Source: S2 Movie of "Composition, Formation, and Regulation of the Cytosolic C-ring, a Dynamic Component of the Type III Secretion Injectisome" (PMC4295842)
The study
The authors tag parts of the injectisome, the membrane complex through which some bacteria deliver effector proteins into host cells, in live Yersinia enterocolitica lacking the major virulence effectors. They use fluorescence microscopy to ask how its components are arranged and whether their subunits exchange.

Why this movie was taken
It is one of a set of photobleaching (FRAP) recordings of different components. The bacterium expresses YscV-mCherry, a fusion to the major export apparatus component in the inner membrane, from its native promoter; brightness reports YscV. Cells were induced under non-secreting conditions, then moved to secretion-permissive medium. One fluorescent spot is bleached by a 20 ms focused laser pulse early in the movie; no label marks which spot. Single greyscale widefield panel, 128 × 128 pixels, about 50 nm per pixel. Except for the bleach frame, frames are walking averages of three 40 ms exposures. After the bleach, intervals lengthen: 25 frames each at 2, 4, 6 and 10 s, about 9 min in all. No clock or scale bar is visible.

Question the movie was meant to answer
What happens to the fluorescence of the bleached YscV-mCherry spot, and of the rest of the cell, over the following minutes?

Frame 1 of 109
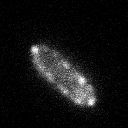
This single Yersinia enterocolitica cell carries injectisomes, needle complexes that span both membranes and export effector proteins. YscV is the large inner-membrane component of the export apparatus; in related systems it forms a ring of nine subunits whose cytosolic domains face the incoming substrates. Other work shows that the assembled machine also has a cytosolic part (ATPase, stalk and C-ring components) that docks onto this membrane core.

YscV-mCherry is now concentrated in discrete foci at the cell envelope: one near each pole, a strong one on one flank, and weaker ones along both sides. These are probably assembled injectisomes, and since the foci are no smaller than the diffraction limit, each may hold one complex or a small cluster. A dimmer signal follows the cell outline and covers its interior, where the membrane above and below the focal plane contributes; it probably includes unassembled YscV and out-of-focus complexes.

No focus looks bleached yet, so this appears to be the starting state. The laser will destroy mCherry in one focus without removing the protein. If YscV subunits exchange, unbleached ones from the membrane pool or other foci should restore it; if they are locked in, it should stay dark. New synthesis and gradual imaging bleaching could blur that distinction.

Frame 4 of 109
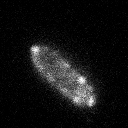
YscV stays where it was: the foci at the two poles and the strong one on the flank hold their places and most of their brightness, so the bleach pulse has apparently not yet hit any of them. This is the pre-bleach baseline. Such stability fits YscV sitting in assembled injectisomes, which in other work are anchored through both membranes and the peptidoglycan, rather than drifting freely in the inner membrane. These few frames cannot prove anchoring, and a steady focus could still be swapping subunits, since exchange between equally bright molecules is invisible until one population is darkened.

The weaker foci along the flanks vary a little, and one beside the lower-flank pole looks slightly more distinct. With averaged frames and few photons, this is no more than noise or a small focus shift, so I would not read it as YscV assembling or leaving.

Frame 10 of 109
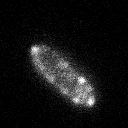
YscV has not visibly redistributed: the polar foci and the strong flank focus stay in place at similar brightness, so no bleached focus can be identified yet and this still serves as the baseline. The cell outline and its dimmer membrane signal are also steady, so the exposures so far have caused no obvious loss of mCherry across the cell.

The focus beside the pole nearest the strong flank focus reappears in the same position throughout. It is therefore probably a real injectisome or small cluster, though its changes in sharpness remain within the noise. Weaker patches along both flanks also recur in roughly the same places, as expected if some of the dim signal comes from complexes held in the envelope rather than freely diffusing YscV. Fixed position shows that a complex stays put, but says nothing about whether its subunits are being replaced.

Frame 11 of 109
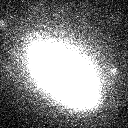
The mCherry on YscV is now being driven by the bleach pulse: intense laser light excites the chromophores until many are permanently destroyed, while the YscV they are fused to should stay in its complex. The whole cell is overwhelmed by saturated signal, which is the flash itself and says nothing about YscV amount.

The glow spreads past the cell outline on all sides, so it hides every focus and does not reveal which injectisome was targeted. It also leaves open how much YscV elsewhere lost fluorescence, since stray laser light could bleach some of the surrounding membrane pool.

This sets time zero for exchange. A membrane protein the size of YscV would probably diffuse well under a tenth of a micrometre during a 20 ms pulse, so little replacement should occur within it. The next frames should show which focus has dimmed, and the unbleached foci can then serve as the control.

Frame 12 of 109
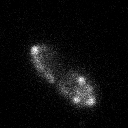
YscV at the middle of one flank has lost its mCherry signal, presumably with the protein still in place. The weak focus that kept recurring there before the pulse is gone and only about a tenth of its brightness is left, so that complex was probably the target.

The loss is graded rather than confined to one complex. About half the signal survives 0.7 µm away and more than four fifths beyond 1.5 µm, and the cell as a whole has lost about a third, so the edges of the beam probably bleached YscV well outside the focus. The opposite flank now shows a gap about half as bright as its neighbours, but that stretch was already about a third dimmer before the pulse, so only part of the gap comes from bleaching.

YscV foci at both poles, beside one pole, and farther along the bleached flank keep at least four fifths of their brightness and serve as comparisons.

The dark patch means that fluorescent YscV has not refilled the region by this first post-bleach image. That rules out complete, near-instant mixing of the whole pool, but slower diffusion or exchange into injectisomes remains possible. Recovery of the dim membrane signal would show mobility; only a focus returning above it would suggest subunit exchange or new assembly.

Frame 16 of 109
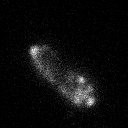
The bleached YscV complex does not re-form a focus in the first 10 seconds or so: the middle of the darkened flank rises only from about a tenth to about an eighth of its earlier brightness, with nothing standing out above its surroundings. Subunit replacement in the targeted complex is therefore not evident yet.

The membrane around it may be changing slightly. The gap in the opposite flank rises from about half to six tenths of its neighbours' brightness, near its depth before the pulse, and the neighbouring stretch of bleached flank loses its abrupt end. Lateral diffusion of unassembled YscV-mCherry from unbleached inner membrane could do this within seconds, too fast for new synthesis and mCherry maturation. The change is small, however, covers only a few averaged images, and could also come from a slight focus shift.

YscV foci at both poles and farther along the flank stay put. The one beside the pole becomes more diffuse and the far-pole focus dims a little, which again suggests focus rather than YscV leaving them.

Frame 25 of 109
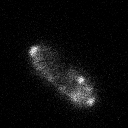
The bleached YscV complex is not regaining fluorescence: about half a minute after the pulse, the middle of the bleached flank holds no more than about a seventh of its earlier brightness, with no new focus there. Unbleached YscV foci at both poles and farther along that flank keep their positions, so injectisomes still look fixed, and on this timescale the targeted one shows no visible subunit replacement. Slow exchange would not show yet.

The membrane pool is less clear. The opposite flank's gap deepens again to about half its neighbours' brightness before the last images show a faint bridge, no stronger than the flicker. The stretch between the dark zone and the flank focus brightens by about a quarter, which could be mobile YscV entering the margin of the bleached area or a neighbouring complex coming into focus. A steady refill is not established. If much of the dim signal comes from out-of-focus, anchored complexes, it would refill poorly. The flank focus also looks sharper, probably through a focus change rather than added YscV.

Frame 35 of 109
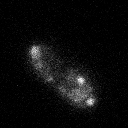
The bleached YscV remains unreplaced about 50 seconds after the pulse: no focus has returned on the middle of the darkened flank, while the focus farther along that flank and the one at the nearer pole stay bright and fixed. YscV therefore appears to be held in its complex on this timescale, although minutes-scale exchange is still possible.

The dim membrane around it has not clearly refilled either. Inner-membrane proteins in other bacteria diffuse at about 0.01–0.1 µm²/s [PMC3485324], enough to spread across this dark half-micrometre in seconds. Much of the dim signal therefore probably comes from anchored or out-of-focus complexes, or the mobile pool is small. The margin nearest the flank focus brightens further midway, then fades partly, so it is not a steady inward spread.

The opposite flank keeps its gap, and a weak patch at its far-pole edge looks more distinct, but too little to call assembly. The focus at the far pole has broadened and dimmed, probably through a small focus change plus some imaging bleaching, rather than YscV leaving.

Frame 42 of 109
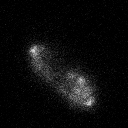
The bleached YscV complex still shows no clear replacement a little over a minute after the pulse: the middle of the darkened flank has no distinct focus. A faint patch between that zone and the surviving flank focus is somewhat easier to see, but it lies within flank that was already fluorescent, so it is probably another complex coming into focus rather than recovery.

The unbleached injectisomes keep their positions while their sharpness changes in opposite directions. YscV at the far pole tightens into a compact focus, whereas the flank and near-pole foci gradually spread and dim. Subunit loss or imaging bleaching alone would not sharpen one focus while blurring others, so a focal drift or slight tilt of the cell is the likelier cause. The far-pole change supports my earlier reading that its broadening was not YscV leaving.

The same blur softens the gap in the opposite flank and erases the weak patch beside it, so neither demonstrates membrane refilling or complex disassembly.

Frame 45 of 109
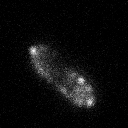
YscV is still not being replaced in the bleached region at about a minute and a half after the pulse. The middle of the darkened flank stays without a focus even as the rest of the envelope comes back into sharp view, so blur is unlikely to be hiding a recovered bright complex there.

Over these 12 seconds or so the flank focus tightens and brightens in its old position, the foci at both poles stay put, and the opposite flank narrows to a crisp edge. Such simultaneous sharpening points to the cell returning to focus, not to YscV joining many injectisomes at once. It supports the earlier reading that the flank focus had not lost subunits when it blurred.

Weak patches on both sides of the opposite flank's gap also brighten. The clearer one, on the near-pole side, lies where a patch sat before the pulse, so it is probably an anchored complex. The gap itself remains dim, with no convincing refill by mobile YscV. The faint patch next to the bleached zone stays diffuse and gains nothing, which again argues against recovery.

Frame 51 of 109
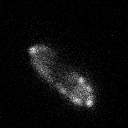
YscV in the bleached complex still shows no replacement nearly two minutes after the pulse: the middle of the darkened flank has no focus, and the faint patch beside it has faded slightly rather than grown.

Elsewhere, the focus beside the near pole emerges from diffuse signal over about 24 seconds. It lies about where that focus sat before bleaching, so an existing injectisome or small cluster has probably come back into focus. New assembly is a weaker explanation, because the strong flank focus and the far-pole focus dim a little over the same period while holding their positions. A slight tilt or focal drift would produce these opposite changes without YscV moving between complexes.

The gap in the opposite flank briefly becomes shallow, close to its depth before the pulse, then deepens again with abrupt ends. That was therefore not lasting refill. Because this stretch was partly dim from the start, the dark flank is the better test of membrane mobility, and it has not filled either.

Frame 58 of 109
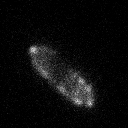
The bleached complex still shows no replacement of its YscV about two minutes and twenty seconds after the pulse: the middle of the darkened flank has no focus, and the faint patch beside it stays weak and grainy. If YscV subunits exchange at all in this complex, they do so too slowly to show over this period.

The surviving flank focus gradually dims and spreads over these 28 seconds or so, and the near-pole focus softens late on, while the far-pole focus becomes compact again. All three hold their positions. Slight focal drift or tilt, on top of slow imaging bleaching, explains this better than YscV leaving one complex for another, especially as the darkened site gains nothing.

The gap in the opposite flank is sharp at first, then shallower in the last few images. That could be a little mobile YscV entering, but similar bridges have faded before and the focus is shifting, so refill remains unproven.

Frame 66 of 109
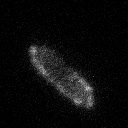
The bleached complex has regained no YscV focus about three minutes after the pulse, although its surroundings look a little less dark. In the last two images the gap in the opposite flank fills to an almost continuous edge, slightly shallower than before the pulse, and the notch in the bleached flank is shallower, with faint signal in the interior between them. The targeted spot itself still holds only about a seventh of its earlier brightness. Slow entry of mobile YscV-mCherry into the inner membrane is possible, and a little newly made protein could add to it.

Focus is a strong rival explanation. The patch beside the gap sharpens with its brightest part about 0.2 µm nearer the gap, then dissolves into the flank, while the far-pole and near-pole foci dim and spread. Neighbouring anchored complexes at different depths could shift the patch this way, and their YscV blurred across the gap could look like refill, as in earlier transient bridges, so the bridge needs to persist.

Even if the refill is real, diffuse signal would show only membrane mobility. The bleached complex itself still shows no sign of gaining replacement subunits.

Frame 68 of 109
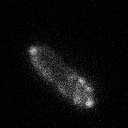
The bleached YscV complex still shows no replacement about three minutes and ten seconds after the pulse: the middle of the darkened flank has no focus. The gap in the opposite flank, almost bridged at the last note, opens again over these 12 seconds, so that apparent refill was most likely blur rather than mobile YscV entering the membrane.

The unbleached complexes change sharpness in place. YscV at both poles tightens into compact, brighter foci, while the opposite flank softens. On the bleached flank, the signal nearer the bleached zone sharpens as its neighbour toward the near pole dims. Both are already visible in the earlier images, about half a micrometre apart, so they are probably two anchored complexes or clusters seen at different focal depths. A tilt or focal shift explains this better than YscV moving or exchanging between them, and the brightening focus lies outside the bleached zone, so it is not recovery.

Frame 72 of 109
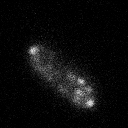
The bleached YscV complex still shows no replacement a little over three and a half minutes after the pulse: no focus stands out on the middle of the darkened flank. The faint patch beside the surviving flank focus remains grainy and diffuse, and since it lay outside the dark zone from the start, it is not recovery.

The opposite flank loses its crisp edge over these 24 seconds, while grainy YscV signal inside the cell near the near pole gathers into a patch away from either edge. The focal plane has probably moved from the cell's midline toward its upper or lower membrane, bringing anchored complexes there into view; new assembly is possible but less likely. The flank focus and both polar foci stay compact and in place, so those complexes show no obvious loss of YscV. The gap in the opposite flank persists, though shallow and blurred, so membrane refill is still not established.

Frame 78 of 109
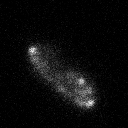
The bleached complex still shows no replacement of its YscV a little over four minutes after the pulse: the middle of the darkened flank has no focus, and the patch beside the surviving flank focus spreads into diffuse signal rather than extending into the dark zone.

The YscV patch inside the cell near the near pole gradually dissolves over these 36 seconds, as the opposite flank regains some of its edge. This reversal supports the earlier view that anchored complexes in the upper or lower membrane had come into focus; newly assembled ones would be expected to persist. The flank focus blurs midway, then becomes compact again in place, so its dimming was not lasting loss of YscV.

The gap in the opposite flank is now shallow, with weak signal running through it for several images. Slow entry of mobile YscV is possible, but the patch at its edge also sharpens as focus shifts, and earlier bridges reopened, so membrane refill remains unproven.

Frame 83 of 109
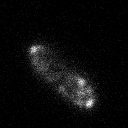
The bleached complex still shows no replacement of its YscV a little over four and a half minutes after the pulse: no focus stands out on the middle of the darkened flank, only a faint haze.

The gap in the opposite flank reopens progressively over these 30 seconds, from a weak bridge to a distinct notch, while the patch at its edge gathers into a compact focus in place. The weak signal in my last note was therefore probably blur from neighbouring YscV rather than lasting refill. In the near-pole half, the YscV signal now forms more of a rim around a dimmer interior, so focus there has probably returned toward the midline. Anchored complexes fit this better than YscV newly joining the patch.

The far-pole focus extends along the polar cap toward a weaker neighbour, probably another complex coming into view. The flank and near-pole foci stay bright and fixed, so they show no obvious YscV loss.

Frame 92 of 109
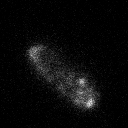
The bleached complex still shows no replacement of its YscV about six minutes after the pulse: the middle of the darkened flank has only haze. A faint patch between the dark zone and the flank focus stands out for a few images midway, then fades. It lies where weak signal has come and gone before, so it is probably a neighbouring complex passing through focus, not recovery.

The far-pole focus spreads gradually over these 78 seconds into a dim crescent along the polar cap, while the flank focus stays compact and the near-pole focus softens and then partly re-forms in place. This far-pole complex has blurred and sharpened before, so tilt or focal drift, with some imaging bleaching, is likelier than YscV leaving it.

The patch beside the opposite flank's gap dissolves as the gap becomes shallow. Their coupling again favours blur, although slow entry of some mobile YscV remains possible; refill of the membrane would not by itself show exchange into the complex.

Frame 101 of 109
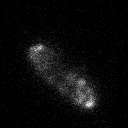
The bleached complex still shows no replacement of its YscV about seven and a half minutes after the pulse. The middle of the darkened flank has no focus, and a dim region still separates the two halves of the cell. If YscV is exchanged here, it is too slow or too limited to see, while new synthesis has not visibly filled the site either.

The far-pole crescent re-forms into a compact signal within about 30 seconds, then its brightest part shifts along the polar cap to where a weaker neighbour appeared earlier. For several images midway, two maxima of similar brightness about 0.4 µm apart are visible together. Two anchored complexes or clusters changing in focus explain this better than one migrating, though small movements cannot be excluded. The near-pole focus also tightens in place.

The patch beside the opposite flank's gap reappears midway and softens again. Late on, the flank focus spreads as its neighbour toward the dark zone becomes clearer. That neighbour lies outside the darkest zone and has come and gone before, so it is probably not recovery or YscV passing between complexes.

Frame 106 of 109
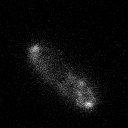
The bleached complex still shows no replacement of its YscV about eight minutes and twenty seconds after the pulse: the middle of the darkened flank has no focus, only faint haze. Any subunit exchange in this complex is therefore too slow or too limited to detect here.

The brightest YscV signal at the far pole shifts back along the cap over these 50 seconds, broadening as it goes. This reversal fits two anchored complexes alternating in focus better than one complex migrating, although small back-and-forth movement remains possible. The flank focus and its neighbour toward the dark zone both soften in place, while the near-pole focus stays compact, so focus or tilt plus gradual imaging bleaching is likelier than YscV leaving.

The gap in the opposite flank becomes shallow as the patch beside it dissolves, leaving weak, almost continuous signal. Mobile YscV could contribute, but this pairing has accompanied earlier transient bridges, so membrane refill remains unproven.

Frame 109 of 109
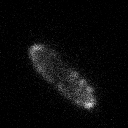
YscV in the bleached complex ends the recording unreplaced, nearly nine minutes after the pulse: the middle of the darkened flank holds about a sixth of its earlier brightness and nothing stands out above the haze. Over the same minutes the whole cell has lost about a quarter of its signal, mostly to imaging bleaching, so the site has gained a little relative to the rest, but as diffuse signal rather than a focus. This fits YscV held stably in assembled injectisomes, as in a later study where bleached YscV foci in secreting cells did not reappear or did so only very slowly [PMC12603124]. Slow or partial exchange could still hide in the noise.

Over these last 30 seconds the opposite flank regains its edge and its gap reopens as a notch, so the near-continuous signal before it was mostly blur, not lasting refill by mobile YscV. Grainy YscV signal inside the near-pole half dissolves at the same time, as expected if focus returns to the cell's midline.

The flank and near-pole foci stay in place, and the flank focus's neighbour clears outside the darkest zone. The flank focus is much weaker than just after the pulse, but it dimmed as far once before and came back, so focus probably explains most of that. The far-pole signal spreads along the cap again, consistent with two anchored complexes changing in focus.

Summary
YscV, the large inner-membrane export component, gathers in injectisomes along the envelope of this *Yersinia* cell. Before the pulse, YscV-mCherry formed bright foci at both poles and on one flank, plus weaker ones, including one at mid-flank. The pulse (frame 11) removed about nine tenths of the mid-flank signal, presumably leaving the protein in place. The loss was graded, about half at 0.7 µm, so the beam also bleached surrounding YscV and the whole cell lost about a third of its fluorescence. Unbleached subunits entering that complex should have restored a focus. None appeared by about 10 s (frame 16), 1 min 50 s (51), 4 min 10 s (78) or nearly 9 min (109).

The surviving foci stayed within about 0.15 µm of their places while blurring, sharpening and slowly dimming, probably through focus drift, tilt and imaging bleaching; only the far-pole signal shifted visibly along its cap. The opposite flank's gap was already about a third dimmer than its neighbours before the pulse and about half as bright as them after it. Apparent bridges across it came and went with focus. YscV thus behaves largely as a stable, anchored component.

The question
The bleached spot showed no clear recovery over nearly nine minutes. Its brightness went from about a tenth of the pre-pulse level to about a seventh within half a minute, and was about a sixth at the end, without a focus above the haze. Because the whole cell lost about a quarter of its signal over the same time, the site gained somewhat relative to the rest; a little mobile YscV, slow exchange, or light blurred from neighbours could each account for that. The main YscV foci remained, with fluctuating brightness.

The comparison recordings frame this result: a bleached EGFP-YscQ focus regained about 60% of its contrast within roughly four minutes, whereas a bleached YscC-mCherry focus did not return. YscV resembles YscC. A later study likewise found that bleached YscV foci did not reappear or did so only very slowly in secreting cells [PMC12603124]. The movie therefore argues against extensive exchange within minutes, but one cell with a weak, unmarked target and drifting focus cannot give a rate or exclude slow, partial exchange.

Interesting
1. The dark area around the target stays dark to frame 109. Inner-membrane proteins in other bacteria diffuse at about 0.01–0.1 µm²/s [PMC3485324], so freely diffusing YscV should fill it within seconds to tens of seconds. The mobile pool may therefore be small, with most YscV assembled or otherwise confined. Confidence is moderate, since focus drift obscures weak refill. Single-molecule tracking, or FRAP in a mutant lacking the membrane rings, where the export apparatus is reported to diffuse freely [PMC12603124], would test this.

2. Before the pulse, the half containing the strong flank focus held about a tenth more YscV signal. The larger difference afterwards is at least partly made by the bleach, which hit the other half harder. Uneven accumulation, perhaps by pole age or local envelope growth, is possible. Confidence is low from one cell, and tilt could contribute. Following lineages with a pole-age marker would test it.

3. Far-pole signal shifts along the cap, and in frames 97–100 two maxima about 0.4 µm apart are visible together. Two fixed complexes or clusters changing in focus seem likelier than one moving, but slow local movement is possible. Confidence is moderate. Three-dimensional imaging with a second label on the outer-membrane ring would distinguish them.

